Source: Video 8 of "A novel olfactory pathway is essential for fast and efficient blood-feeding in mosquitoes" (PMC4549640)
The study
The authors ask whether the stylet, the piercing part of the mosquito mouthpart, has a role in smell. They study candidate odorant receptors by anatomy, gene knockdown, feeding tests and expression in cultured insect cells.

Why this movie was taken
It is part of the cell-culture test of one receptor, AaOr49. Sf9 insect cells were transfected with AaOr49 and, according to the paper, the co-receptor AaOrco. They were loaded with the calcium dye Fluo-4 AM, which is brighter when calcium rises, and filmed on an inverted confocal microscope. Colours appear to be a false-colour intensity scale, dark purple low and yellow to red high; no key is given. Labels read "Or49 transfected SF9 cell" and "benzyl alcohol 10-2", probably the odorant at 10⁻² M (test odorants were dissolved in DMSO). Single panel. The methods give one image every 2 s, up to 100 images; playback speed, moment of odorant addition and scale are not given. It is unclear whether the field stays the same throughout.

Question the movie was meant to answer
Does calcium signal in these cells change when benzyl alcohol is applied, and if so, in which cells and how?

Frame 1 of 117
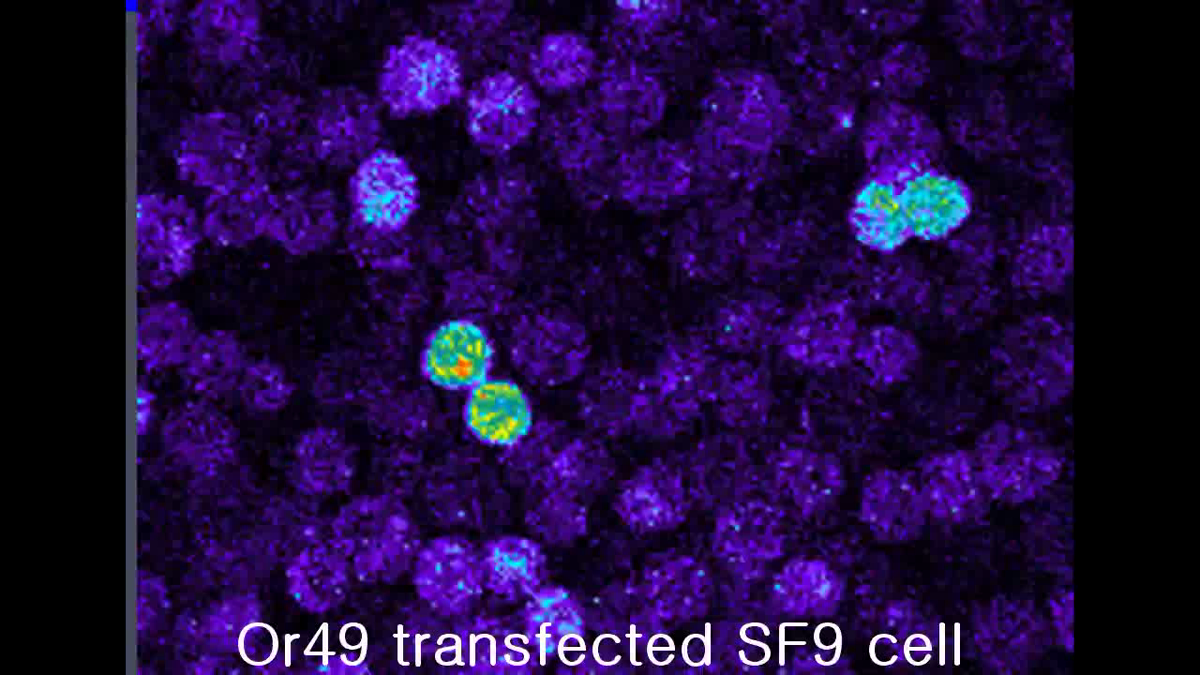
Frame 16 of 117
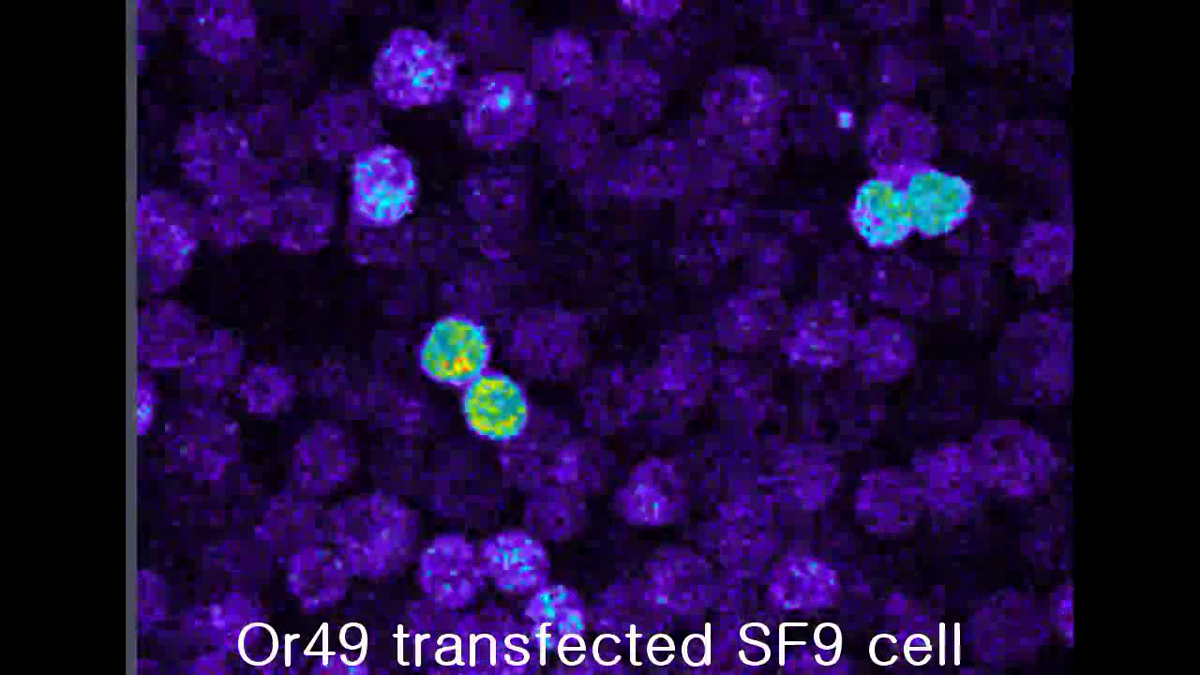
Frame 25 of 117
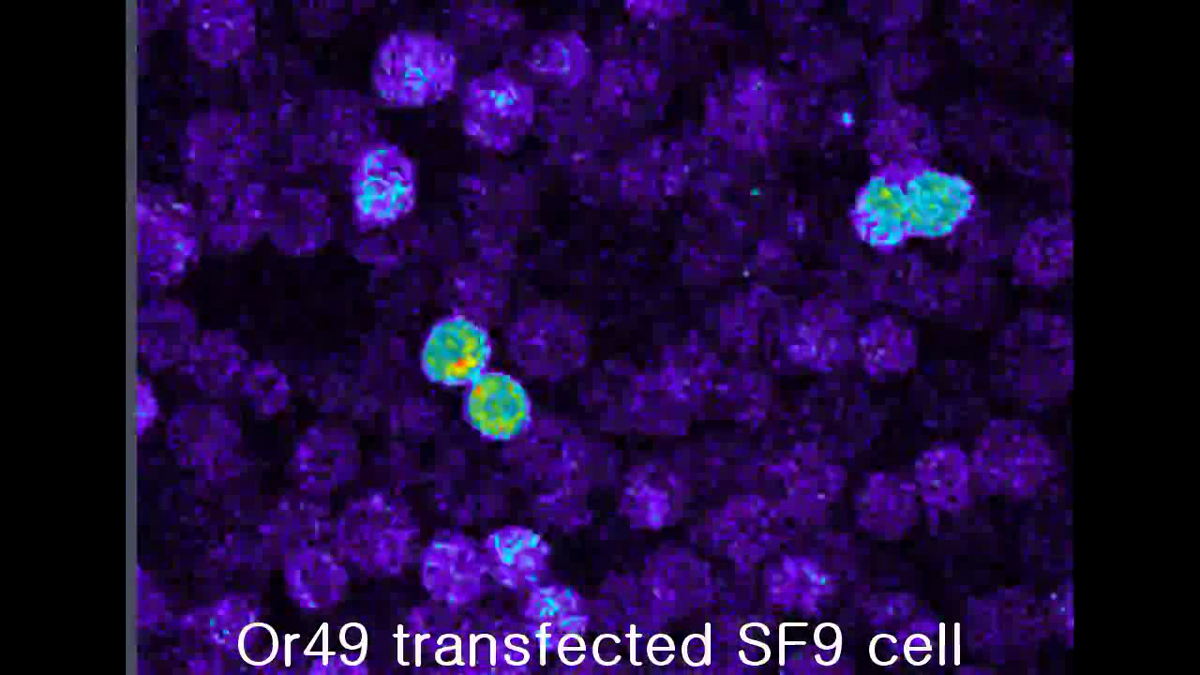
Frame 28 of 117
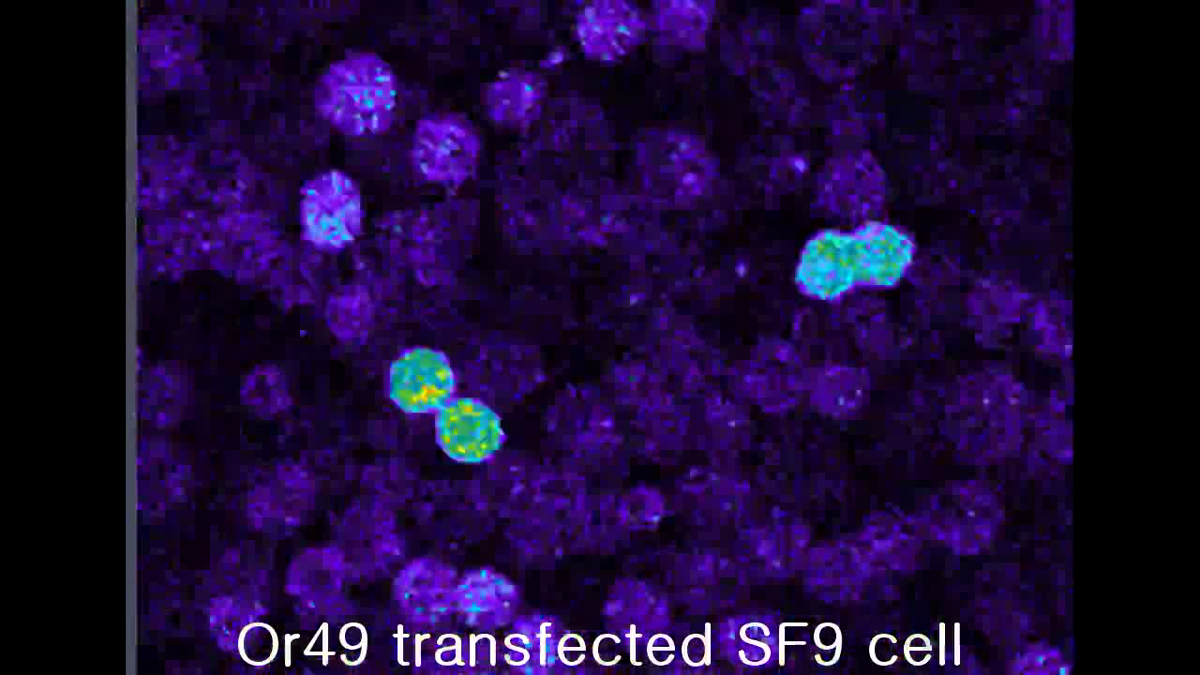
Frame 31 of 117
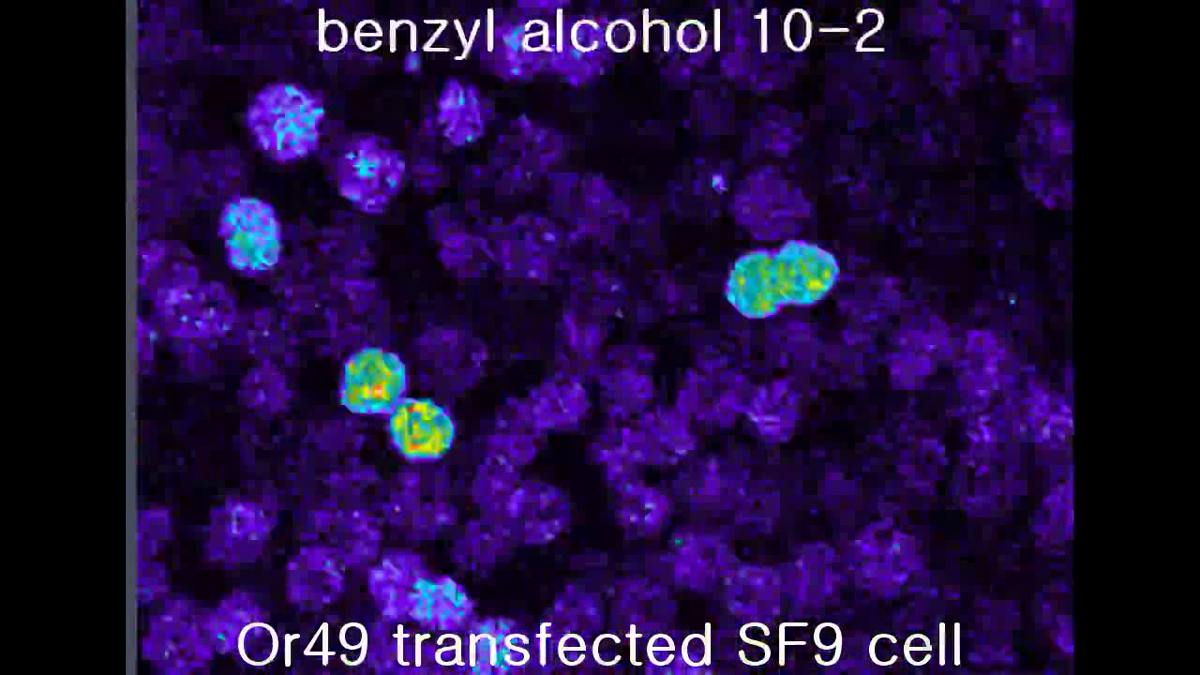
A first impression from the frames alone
Three neighbours with similar resting Fluo-4 signal take three different courses. Frames: all three cells are intermediate in brightness before the odorant, and they lie close together. The late responder jumps at about frame 43, fades, and is nearly gone by 98-115. The far-left cell pauses, climbs from about 49 to 58, stays high and blebs. The third cell first loses its patches, then rises slowly from about 49 to 75 and keeps much of the gain. Inference: resting dye load alone cannot set these courses, nor can position or arrival time across such a small area. Receptor dose, store filling or membrane toughness probably differs between the cells. This internal comparison tests the dye-load explanation better than comparing bright cells with dim ones.

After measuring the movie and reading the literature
Neighbouring cells part ways after one odorant
After benzyl alcohol arrived, one of three neighbouring insect cells flashed and then lost most of its calcium-dye signal, a second stayed bright and blebbed, and the third could not be told apart from the slowly brightening dim cells around it.

What is missing comes first. No receptor tag, leak dye, calibration or solvent movie is available, so no cause could be tested.

The first reader saw three neighbouring cells with similar resting Fluo-4 signal take three courses, and argued that neither dye load nor arrival time can explain them. Two of the three courses stand. The movie contains 39 separate images. On an ordinal colour index the far-left cell rests at 70, the late responder at 59 and the third cell at 55. The far-left cell is brighter than the late responder in 9 of 9 baseline images, so the match is rough.

Both responders step up by 25-29% as the field slides and the label appears. The late responder then jumps at frames 42-45, peaks at 1.8 times rest and falls to half of rest. The far-left cell climbs at 48-60, ends at 1.9 times rest and blebs.

The third cell shows no first step. Its later gain of 15 lies inside that of dim cells: 18 of 28 picked late and 17 of 49 picked before the rise gain as much. One of three alternative colour spacings puts it slightly below the late-picked cells. It cannot be claimed as a third response.

Among eight tracked cells, resting signal ranks absolute peak (rho 0.90) but not fold rise, timing or retention; with eight cells these nulls are weak. Three of eight end below rest, but two bright cells were still falling at the end, so separate fate classes are not shown.

Arrival time was dismissed too early. Dim cells higher in the image brighten earlier (rho 0.73, n=28; 0.50, n=47 with unbiased picking). In the eight brighter cells the trend is not significant (0.64, p=0.086). A tilted focus change could look the same. The fit gives about 2 of the 10 frames separating the two responders.

The best support for the idea comes from Video 6. Two touching cells matched at rest both rise; one then fades in place while its neighbours stay sharp. Video 7 has one loss in two unmatched cells, and Video 5 none in two.

The paper reports mean responses, and its stills leave out two of the three cells. Wide single-cell variation to one stimulus is already documented in PMC5199124. What remains new is the setting and the fall below rest. Dye loss is a guess.

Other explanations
1. Position or arrival order. FOR: dim-cell half-rise time rises with vertical position: late-picked n=28, rho 0.73, p=1e-5; early-picked n=47, rho 0.50, p=0.0004. AGAINST: the early-picked set is weaker; in the bright cells rho is 0.82 (n=7) only when T is left out, a choice made after seeing T, and 0.64, p=0.086, with all 8. The fit predicts a 2.2-frame lag from L to F; 9.6 is seen. A tilted focus change would give the same order. As contributor 0.5, as full cause 0.1. The first reader's exclusion of position is therefore not safe, but position is not enough.

2. Focus or drift. FOR: the field slides unevenly at 28-43; background gradient/mean falls steadily 0.053 to 0.037 from frame 36 to 108, including during L's fade, though rising haze could do this too. AGAINST: L's jump follows the main slide, its fade leaves the surround unchanged, neighbours F and T do not fade with it. For T's dip and part of the first step 0.5; for the L/F divergence 0.2.

3. Resting dye load alone. FOR: F0 ranks absolute peak 0.90 (n=8); F starts 20% above L. AGAINST: matched pair in Video 6 (1 of 1) diverges; no ranking of fold, timing or retention in 8 cells. 0.1.

4. Non-specific membrane effect of 10⁻² odorant, compatible with the main reading. FOR: F blebs (1 cell), signal below rest (3 of 8), dim cells brighten. AGAINST: Fig. S5B shows almost no mean benzyl alcohol response in untransfected cells. 0.5 as contributor to late fates.

5. Bleaching. AGAINST: baseline flat in L and F, and F holds under the same light. 0.05.

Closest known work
Nearest, opened: PMC5199124. 1,904 MCF10A cells, Fluo-4, ATP. Same: one stimulus, wide single-cell variation in latency, peak, decay and steady state; no spatial correlation; IP3 receptor differences explain most. Differs: mammalian cells, G-protein pathway, no signal loss below rest reported in the passages read. Left as new: only the setting (Sf9 odorant-receptor assay, 10⁻² odorant) and the fall below rest.
PMC6001824, opened: Sf9, pIB vector, Fluo-4, bee odorant receptors; same assay, no divergent neighbours in the passages read.
PMC7948460, opened: insect-cell odorant assay where carvacrol was toxic above 250 µM; different compound, bears on rival 4.
Not opened, abstracts only: PMC7817837 (calcium in blebs), PMC9293641 (calcium response subtypes to ethanol).

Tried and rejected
Claim of two fates: dropped, because P1 and P2 are still falling at the end. Claim that L's outline does not shrink: dropped, areas too noisy and centroid frozen after frame 84. Late-picked dim cells alone: biased towards risers, so repeated with early-picked cells, some of which may be spurious low-threshold peaks. Bright-cell position test without T: post hoc, replaced by all 8. First tracking of F off-centre, redone. U's circle is fixed after frame 57; pictures show its flash at 48-51 and fade beside a bright streak, then an empty site, so departure is possible and U counts weakly. Three other colour spacings tried. Video 6 last two values discarded (tracker jumped; pictures confirm the cell stays dim). Searches gave no direct match.

